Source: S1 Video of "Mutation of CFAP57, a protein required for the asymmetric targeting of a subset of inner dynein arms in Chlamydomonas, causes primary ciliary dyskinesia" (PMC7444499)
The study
The authors examine a CFAP57 gene variant found in a person with primary ciliary dyskinesia, an inherited disorder of motile cilia. They study ciliary structure and movement in human airway cells and in the alga Chlamydomonas.

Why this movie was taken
It is the control for a companion recording of nasal cells from the affected person. Human nasal epithelial cells from an unrelated healthy donor were expanded in culture, differentiated into ciliated cells at an air-liquid interface, lifted off their support and imaged live on a slide, in profile. Single panel, DIC (transmitted light) with a 60x oil objective, at ambient temperature; no fluorescent marker, so grey levels show optical contrast only. Recorded at 200 frames per second; the caption gives playback as 15% of normal speed. A four-digit counter is printed at top left (0084 in the first frame, 0312 in the last); its unit is not stated. Scale bar 4 µm.

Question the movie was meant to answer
What path and shape do the cilia of control nasal cells follow during their beat, seen from the side?

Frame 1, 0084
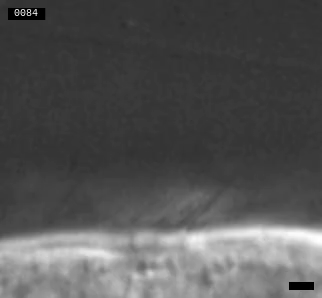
A multiciliated nasal cell holds its tuft of motile cilia out from the apical surface of the epithelial sheet, here seen edge-on. Each cilium grows from a basal body anchored beneath the apical membrane. From other work, its axoneme has nine doublet microtubules around a central pair; dynein arms burn ATP to slide the doublets, and linkers and regulatory complexes convert sliding into bending. In healthy airway, a fairly straight, extended power stroke alternates with a more curved recovery stroke, and this asymmetry drives mucus along. Dynein coordination sets the waveform, so a ciliary protein such as CFAP57 could alter the bend without abolishing motion. This healthy-donor recording provides the reference path.

At this instant the shafts lean together at roughly 45° to the surface, fairly straight and extending several micrometres into the medium, which suggests that neighbouring cilia share an orientation. One still pose cannot show whether they are in power or recovery stroke, or even moving. The apical border on either side shows no clear cilia; those cells are probably non-ciliated, as expected in a mixed culture, although cilia outside the thin focal plane would also be missed.

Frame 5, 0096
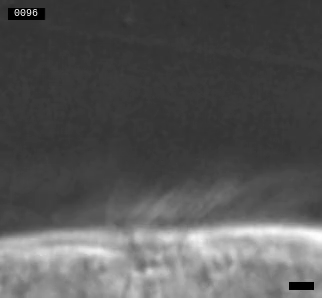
The cilia are beating, and they are close to the end of a sweep toward the right-hand neighbouring cell. The tips on the right side of the tuft advance only about 1-2 µm along the surface, and the shafts there settle low and fairly straight, without a deep hook. The cell surface beneath barely moves sideways, so bending within the shafts, rather than drift of the sheet, must carry them. Progressive sliding by one set of dyneins, resisted near the basal bodies, would produce such a sweep and would slow as elastic resistance builds.

The left edge of the tuft does something else: from 0093 faint shafts there stand nearly upright, so those cilia may already be turning back. The extended shape on the right would fit the end of a power stroke, but no full return has been seen, so the phase remains open. Most shafts keep roughly parallel, consistent with aligned basal bodies and hydrodynamic coupling. They also lose their crisp outlines, so some may be leaving the focal plane.

Faint haze beyond both sides of the tuft makes out-of-focus cilia there more plausible, weakening my earlier suggestion that those neighbours are non-ciliated.

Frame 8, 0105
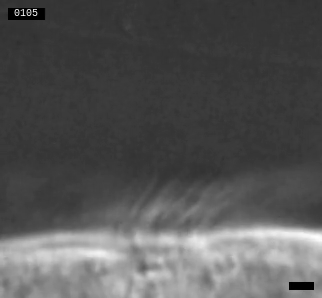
The cilia have reversed and are swinging back, away from the right-hand neighbour. The shafts nearest the left edge of the tuft rise from about 40° to nearly 60°, changing progressively, while those farther right still lean over. Reversal is expected when dynein activity switches to doublets on the opposite side of the axoneme, so that sliding bends the shaft the other way.

Several shafts now stand steeper near the cell than toward their tips, so the base seems to lead and the tip to trail. That would fit a new bend starting proximally, as described for the airway recovery stroke, and would make the earlier rightward sweep the power stroke. The curve is still shallow, however, so this remains tentative.

The steeper left shafts suggest a small phase lag across the tuft, though different ciliary orientations could look similar. Shafts are sharper again, which suggests that the earlier blur was at least partly fast motion rather than only loss of focus.

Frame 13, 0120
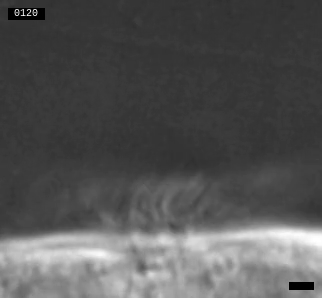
The cilia are now in what looks like the recovery stroke: a bend that began near the cell surface has grown and moved up the shafts. Their lower parts swing away from the right-hand neighbour, passing through upright to lean slightly left, while the distal parts still point right. Shafts that were nearly straight are now clear arcs, with the strongest curvature around mid-length. A bend travelling from base to tip is what local dynein activity relayed along the axoneme should produce, and it lets a cilium return with its tip trailing, typically pushing less fluid than an extended sweep.

This strengthens the earlier assignment of the rightward sweep to the power stroke. The arcs appear staggered: shafts at the left edge straighten up first and those to the right follow, supporting a phase lag across the tuft, probably through hydrodynamic coupling. The apical border stays in place throughout, so the curvature is generated within the cilia.

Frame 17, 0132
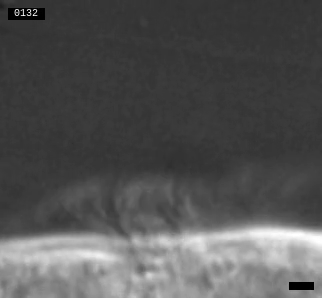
The cilia are carrying their recovery stroke further away from the right-hand neighbour, and the bend has moved outward along the shafts. In the clearest shaft, at the tuft's left edge, the lower part now leans well to the left from its base and the upper part turns back to roughly upright. Shafts on the right side of the tuft follow with a similar but less complete lean. Most of the swing came early in the interval and little was added at the end, so the cilia may be nearing the end of recovery, where the opposing set of dyneins would take over.

The tuft stays about as tall as before, so these cilia do not fold flat against the cell; the return differs from the power stroke mainly in curvature. Blurred shafts now arch over the left-hand neighbour. They could be edge cilia from this cell or out-of-focus cilia of that neighbour, so the exact leftward reach of the beat remains uncertain.

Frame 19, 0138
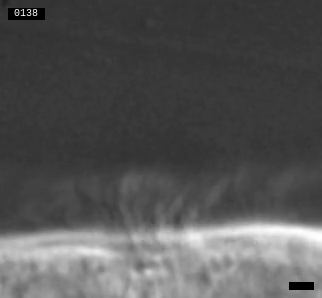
The cilia have switched from recovery to what looks like a new power stroke, toward the right-hand neighbour. The turnaround is staggered: at 0135 the left-edge shaft still holds its leftward-leaning base, while shafts on the tuft's right side cross at different angles. By 0138 several of these right-side shafts tilt rightward and look fairly straight, and the left-edge shaft has swung back to nearly upright. The reversal supports my suggestion that recovery was ending, and it probably reflects dynein activity shifting back to the opposing doublets.

The right-side shafts now seem ahead, whereas the left-edge ones led during recovery. That weakens my simple left-to-right phase lag; the cilia may differ in timing or orientation, or lie at different depths.

A blurred, rightward-tilted streak appears over the right-hand neighbour and the arch over the left-hand one fades. Out-of-focus cilia could contribute to both, so neither fixes the limits of the beat.

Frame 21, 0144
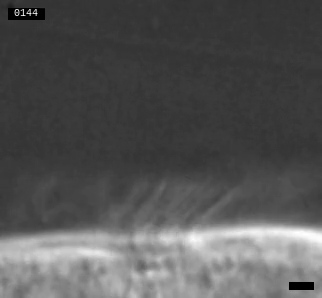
The cilia are well into the new power stroke, and the tuft is realigning as it goes. The left-edge shafts swing from near-upright to about 55° from the surface, leaning toward the right-hand neighbour. Those on the tuft's right side are already down to about 40°. The crossed, curved arrangement of the turnaround becomes an almost parallel set of nearly straight shafts, as expected if dyneins on one side of each axoneme sweep the cilium extended, with the bend concentrated near its base.

The right side still leads, but the gap has narrowed, so the lag probably reflects staggered switching. The blurred streak over the right-hand neighbour now lines up with the rightmost shaft, so it was probably this tuft's own cilium.

The left-side shafts still stand steeper than at 0084, so the tuft has not yet returned to its opening pose and a full beat must take more than 60 counts. If each movie frame is 5 ms (the counter advances three per frame), that is slower than 10 Hz.

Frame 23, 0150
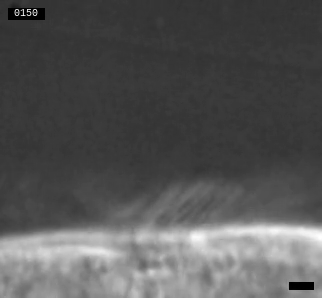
The cilia are completing the sweep, and the laggards on the left are catching up while the leaders on the right have almost stopped. The left-edge shafts tip from about 55° to 45° or lower, their ends moving a few micrometres toward the right-hand neighbour, whereas the rightmost tips barely advance. The right-side cilia are therefore probably near the end of their power stroke, where sliding slows before the opposing dyneins take over; no reversal is visible yet. The shafts remain nearly straight and come closer to parallel, which supports staggered switching rather than fixed differences in orientation.

Fainter shafts just left of the tuft lie lower still, at about 30°, and the arch over the left-hand neighbour has gone. Those out-of-focus cilia are evidently motile too, though which cell bears them is unclear.

The shared lean is now close to the pose at 0084 but has not quite reached it, so a full beat probably takes at least 66 counts, or about 9 Hz or slower under the same timing assumption.

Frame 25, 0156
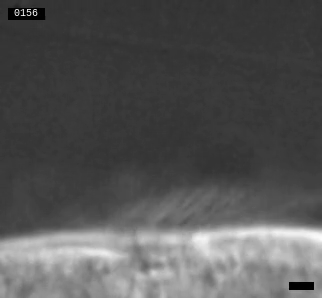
The cilia are reaching the end of their power stroke. The left-side shafts sink from about 45° to 35–40°, while the right-side tips barely advance and no reversal is visible. The tuft and the fainter shafts to its left now form one sloping bank, as expected if the laggards have nearly caught up. The shafts are still largely straight, so the sweep probably ends with most of the bend near the base, where sliding stalls before the opposing dyneins engage.

Their outlines fade even though the tips move slowly, so speed alone cannot explain the blur; the cilia may be tilting out of the focal plane. The cell surface also shifts by roughly half a micrometre, mostly along itself toward the right-hand neighbour, which accounts for only part of the tips' descent.

Hazy material remains more upright to the left of the tuft, possibly out-of-focus cilia at an earlier phase. The low, softened pose resembles 0087 most, 69 counts earlier, or about 8.7 Hz under the same timing assumption, although cilia that linger make the match loose.

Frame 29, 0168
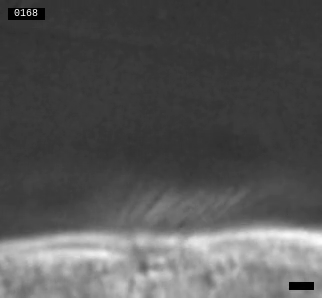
The cilia have begun a new recovery stroke, but only on the left side of the tuft. There the shafts rise from 35–40° to about 50–55°, gradually at first and more clearly by the end, and they start to move away from the right-hand neighbour. The right-side shafts stay near 40°, their tips creeping outward by a micrometre or less. The apical border shifts only slightly, so the left-side rise is generated within the cilia, probably as the opposing dyneins begin a new bend near the base; no deep arc has formed yet.

The left-side cilia therefore finish the power stroke last yet leave it first, repeating the order of the previous beat. A constant delay across the tuft would not do this. The right-side cilia probably dwell longer at the end of the sweep, having stayed almost still since about 0150, although different depths or orientations could contribute.

The left-side pose is closest to 0096–0099, when the left edge was first turning back, 69–72 counts earlier. That supports about 8–9 Hz under the same timing assumption and shows that the order of events repeats from beat to beat.

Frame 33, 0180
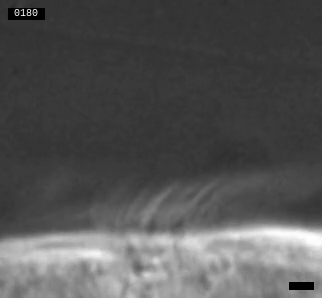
The cilia are forming the bend of a new recovery stroke. The leftmost shafts, which rose first, go on to stand nearly upright by 0174, while the brighter shafts beside them stay low and blurred, again near 40-45°. Their lower parts then swing away from the right-hand neighbour while the tips trail. By 0180 the left shafts are clear arcs, about 65-70° near the cell but near 45° distally. The right-side shafts follow with shallower arcs, so the left again leads. The cell drifts left by up to a micrometre, but drift cannot curve a shaft; dyneins probably started a bend near the base, now spreading tipward.

Recovery therefore spreads through the tuft rather than starting everywhere at once: from its left edge at about 0165-0168 to its right side by 0180. The pose at 0180 best matches 0108, 72 counts earlier, or about 8.3 Hz under the same timing assumption.

The faint band over the right-hand neighbour extends too far for one roughly 8 µm cilium, so it is probably overlapping, out-of-focus cilia.

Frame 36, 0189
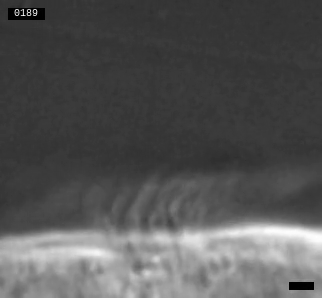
The cilia are deepening the recovery bend and carrying it up the shafts. On the left side of the tuft the lower parts swing steadily away from the right-hand neighbour to upright or slightly beyond, and the distal parts follow by about 3 µm while still pointing right. The right-side cilia, nearly straight distally at 0180, now catch up: one shaft leans left from its base, then turns sharply right about 3–4 µm above the surface. Its tighter, lower bend could be an earlier stage of the broader arcs on the left, so the left lead persists. The apical border shifts by only a few tenths of a micrometre, so the cilia generate this curvature, probably as dynein activity spreads tipward along the axoneme.

Faint arched cilia reappear over the left-hand neighbour, as in the previous recovery, so they beat at a similar phase, whichever cell bears them.

The pose best fits 0117, 72 counts earlier, supporting about 8.3 Hz under the same timing assumption.

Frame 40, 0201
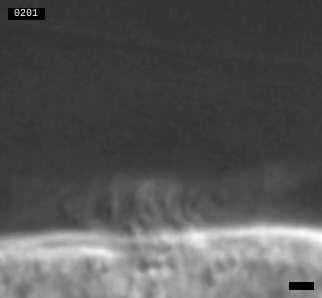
The cilia are carrying the recovery stroke through its later phase, with the bend travelling outward as the lower shafts swing further from the right-hand neighbour. The shaft that was sharply kinked at 0189 first moves its bend about 2 µm left. By 0201 the right-side cilia all lean left from their bases and turn upright about halfway up, so they have largely caught up with the left side. There the shafts pass through C-shaped arcs to nearly upright distally. The tips follow last, as expected if dynein activity spreads along the axoneme; no reversal is visible.

The tuft keeps nearly its full height, so here too the return is curved rather than flattened. Around 0195 the faint arches to the left sharpen briefly and seem to rise from near the tuft's left edge, so they may belong to this cell.

The pose best resembles 0129, 72 counts earlier, again consistent with about 8.3 Hz under the same timing assumption.

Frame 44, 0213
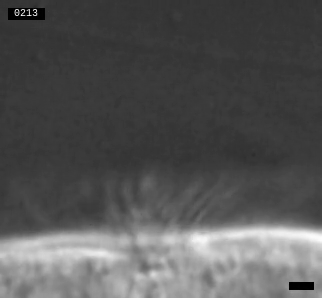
The cilia on the right side of the tuft complete recovery and launch a new power stroke, while those on the left are still finishing the return. At 0204 the right-side shafts reach their furthest lean away from the right-hand neighbour, about 45° near the cell with tips turned upright. They pass through upright by 0207, and at 0213 extend nearly straight at roughly 50° toward that neighbour. The left-edge shafts still lean left from their bases, so the tuft splays into a V.

This reversal takes about 9 counts (15 ms under the same timing assumption), against some 25 for the return, a fast-stroke, slow-recovery asymmetry typical of airway cilia. Dyneins on the power-stroke side have probably engaged only in the right-side axonemes.

The right side again enters recovery last but leaves it first, as in the previous beat, supporting staggered switching. The split is wider this time. The pose falls between those at 0135 and 0144, so this cycle spans roughly 72–75 counts, nearer 8 Hz.

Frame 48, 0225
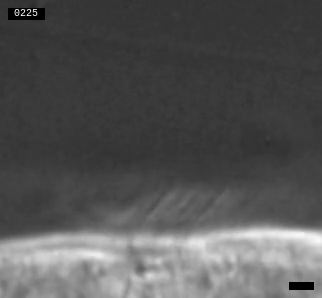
The cilia on the left complete their delayed switch into the power stroke and catch up with those on the right, closing the V into one nearly parallel, inclined bank. At 0216 the left-edge shafts still lean left from their bases, though their tips already point toward the right-hand neighbour. By 0219 the bases are upright and the shafts tip right, and by 0222 most lie at about 50°. This swing takes roughly 6 counts (10 ms under the same timing assumption) and then slows, as expected if power-stroke dyneins slide the doublets rapidly until elastic resistance builds.

The right-side shafts stay near 45–50° throughout, so they probably reached most of their sweep early and are dwelling there. That dwell lets the laggards realign, again favouring staggered switching.

Fainter cilia left of the tuft drop to about 30° and the splayed shapes vanish. The pose resembles 0150–0156, giving 69–75 counts, or 8–9 Hz. No reversal is visible yet.

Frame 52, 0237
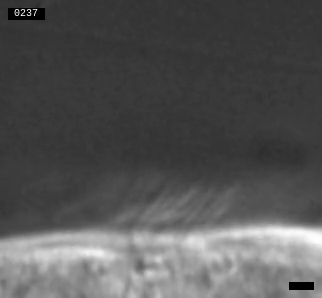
The cilia finish their power stroke and linger near the turnaround, with the tuft gathered into one sloping bank. Between 0225 and 0231 the left-side shafts sink from about 45° to 35–40°, while the right-side shafts hold near 45° and their tips creep forward by no more than about 1 µm. Little moves from 0231 to 0234, which fits dynein-driven sliding stalling against elastic resistance. The shafts stay largely straight and the apical border shifts only slightly.

At 0237 the right-side cilia are still dwelling: their tips have not drawn back, and no recovery arc has formed.

Faint shafts left of the tuft arch upward and move roughly 5 µm toward the right-hand neighbour between about 0225 and 0237, so those out-of-focus cilia are probably still in their power stroke, behind the sharply focused tuft. The sweep therefore seems to reach cilia later the farther they lie from the right-hand neighbour: the tuft's right side first, then its left edge, then these.

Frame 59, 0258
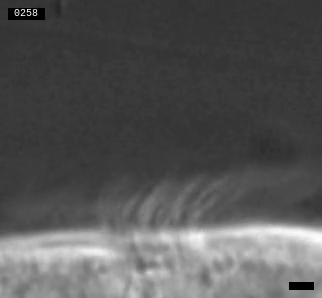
The cilia have entered a new recovery stroke, with the bend starting near the cell and spreading up the shafts. Little changes until 0240. From 0243 the lower parts of the left-side shafts steepen while their tips keep pointing toward the right-hand neighbour. By 0252-0255 these shafts are clear arcs, nearly upright at the base and about 50° distally. The right-side shafts, still almost straight at 0246, curve by 0258. The apical border stays put, so the cilia generate the bend, probably as the opposing dyneins engage first near the base.

The left side leads again, so the same entry order is now seen in three recoveries. The right-side tips stay almost still from about 0222 until 0243, over a quarter of the beat, which supports a longer dwell there as the reason they enter recovery last.

The pose falls between those at 0180 and 0189, giving roughly 69-78 counts, or about 8-9 Hz under the same timing assumption. A faint band reappears over the right-hand neighbour at this phase, as around 0180, so those out-of-focus cilia probably beat at a similar rate but are offset in phase.

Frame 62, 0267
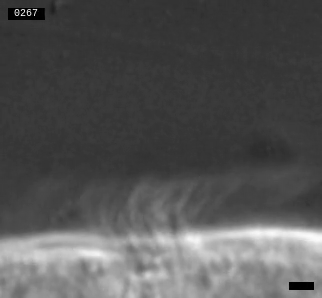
The cilia are carrying the recovery bend up their shafts, with the left side still ahead. The arcs there deepen steadily into C-shapes: their lower parts pass upright to lean away from the right-hand neighbour, while the tips still curve toward it. The right-side shafts keep fairly straight outer parts as these draw back by roughly 3-5 µm. By 0267 one turns sharply about 4 µm above the surface, where its near-upright base meets the right-tilted outer part. The apical border barely moves, so the bending is again generated within the cilia, probably as recovery-side dynein activity spreads tipward. No reversal is visible.

Faint arched cilia return over the left-hand neighbour, as in both earlier recoveries.

This pose, kink included, best matches 0189, 78 counts earlier, or about 7.7 Hz under the same timing assumption. The path therefore repeats closely, but the interval seems longer than in the first cycle, so timing probably varies more than shape.

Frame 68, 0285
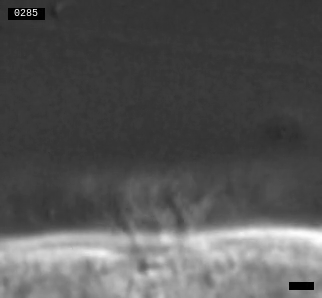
The cilia finish their recovery stroke, and those at the right edge of the tuft begin the next power stroke while the left side lags. Through 0273 the bend moves outward as the lower shafts swing away from the right-hand neighbour. By 0276 a right-side shaft leans left at about 50-55°, nearly straight for some 6 µm before turning upright. Its bend therefore lies farther out than the kink at 0267, as expected if dynein activity spreads tipward, though I cannot be sure it is the same cilium.

Little changes until 0279, then the rightmost shafts tip toward the right-hand neighbour and stand splayed at 0285. Left-side shafts still lean left at their bases, so the power-stroke dyneins have probably engaged only in some axonemes. This is the third power stroke in which the right side leads, so the staggered order looks reproducible.

The extreme lean comes 72-75 counts after that at 0204, or about 8 Hz under the same timing assumption, so the slowing I inferred at 0267 was probably overstated.

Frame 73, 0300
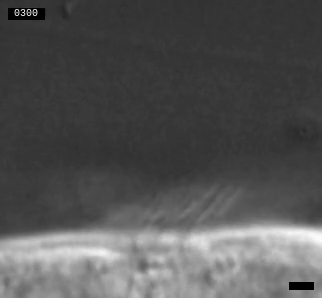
The cilia on the left complete the switch into the power stroke, and the tuft closes from a V into one inclined, nearly parallel bank. At 0288 the right-side shafts already lean toward the right-hand neighbour while the left-edge ones are only upright. The left then swings fast, reaching about 50–55° by 0294, and sinks more slowly to about 40°. The right-side tips advance some 2 µm by 0291 and then almost stop, probably as elastic resistance balances dynein-driven sliding. No reversal is visible.

The stroke also moves fluid: two particles in the medium, well beyond the cilia, shift about 2–3 µm in the same direction, mostly during the fast phase, while the cell surface moves by only about 0.2 µm. Both particles drifted the other way during the preceding recovery, by about 3 µm for the nearer and 1 µm for the farther, and both have now passed their earlier forward limits. The medium therefore rocks with the beat but gains ground in the power-stroke direction, as an extended sweep and a curved return should produce; unfocused cilia probably contribute.

The realignment comes 69–75 counts after the previous one, again about 8–9 Hz under the same timing assumption.

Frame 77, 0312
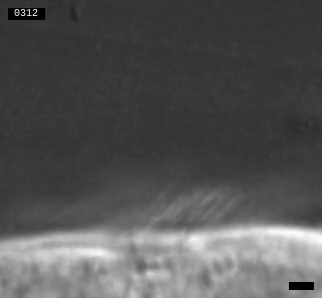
The cilia linger at the end of their power stroke, and no recovery bend is yet clear when the recording ends. The right-side shafts stay near 45°, with tips almost fixed. On the left, shafts at about 50-55° stand out from 0303 to 0309, then give way by 0312 to a lower, slightly bowed bank near 40-45°. Because the steeper pose does not last and the shafts do not move back, it probably reflects late cilia finishing their sweep rather than a sustained reversal; the slight bow could be the first recovery curvature.

A faint patch left of the tuft moves roughly 4 µm toward the right-hand neighbour by 0309, so out-of-focus cilia there are probably still in power stroke, trailing the tuft as they did at 0225-0237.

The farther particle creeps about 1 µm forward; the nearer shows little sideways movement, so flow probably slows as the cilia dwell. Across three beats, control cilia sweep out extended and return as curved arcs, at roughly 8-9 Hz under the same timing assumption.

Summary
A healthy-donor multiciliated nasal cell beats its cilia back and forth over an apical surface that sways by about 1 µm at most and out of step with the beat, so the bending must arise within the shafts. From other work, dynein arms slide the axoneme's doublet microtubules, and linkers and regulatory complexes turn that sliding into bends. The recording opens at the end of a power stroke (0084–0096), with extended shafts leaning toward the right-hand neighbour. Three recoveries follow (about 0096–0132, 0165–0204 and 0240–0279), each starting at the left edge of the tuft: a bend forms near the cell and moves tipward while the tips trail. Each leads into a power stroke (about 0135–0156, 0207–0231 and 0282–0300), in which nearly straight shafts swing quickly, then slow and linger. At 0312 the tuft is again near the end of its sweep.

Poses recur about every 72–75 counts on average. If one movie frame (three counts) is 5 ms, this is about 8 Hz, within the range for healthy nasal cilia at 25 °C (median 7.0 Hz, 6.2–9.6; PMC8471803). If each count is 5 ms, it is nearer 2.7 Hz, unusually slow. The first reading is likelier, but the counter's unit is not given.

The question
Control cilia sweep out extended and return curved. The power stroke carries nearly straight shafts from a left-leaning or upright start to about 40–45° above the surface on the right (0138–0156, 0213–0231, 0285–0300). In recovery, the base leads back past upright while the tip trails, forming arcs whose bend moves outward (0105–0132, 0180–0204, 0252–0276). The sweep back to the right takes roughly 10 counts and the return about 25–40, the fast-forward, slow-back asymmetry known for tracheal cilia (PMC6197291). The tuft stays tall rather than folding flat.

The movie answers the question clearly for overall shape and sequence, which repeat over three beats, but only partly for the exact path: shafts overlap, blur and may leave the focal plane, so no single cilium or tip can be followed through a whole cycle.

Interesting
First, the left side leads into each recovery, yet the right leads each power stroke (V-shaped splay at 0213 and 0285). The right-side cilia stay almost still for about 20 counts after the sweep (0150–0168, 0222–0240), the left-side ones for only about 10, so a longer dwell probably explains the order. Out-of-focus cilia farther left sweep later still (0225–0237, 0303–0309), so the power stroke seems to pass along the epithelium against its own direction. That resembles an antiplectic wave, although tracheal recordings from six species found mostly symplectic ones (PMC8827335). The order within the tuft is secure; its cause and the wave are not, because depth or orientation could contribute. Tracking single cilia at several focal planes, and in more viscous medium, would test this.

Second, the pause after the sweep itself needs a cause. Sliding may stall against elastic resistance before the opposing dyneins engage. A slow drift between effective and recovery strokes is also seen in isolated tracheal cilia (PMC6197291), so the pause need not depend on neighbours. It is well supported on the right side, though out-of-plane motion could mimic part of it. Three-dimensional tracking while varying ATP in reactivated cilia would help.

Third, two distant particles report the flow. They drift back by about 3 and 1 µm during the third recovery, then forward by about 5 and 4 µm from the turnaround at 0270–0279 to the end, so the medium rocks with the beat but advances overall. Confidence is moderate: only one full reversal is seen, and unfocused cilia contribute. Tracking beads over many beats, with cilia active and arrested, would show how far the curved return limits backflow.

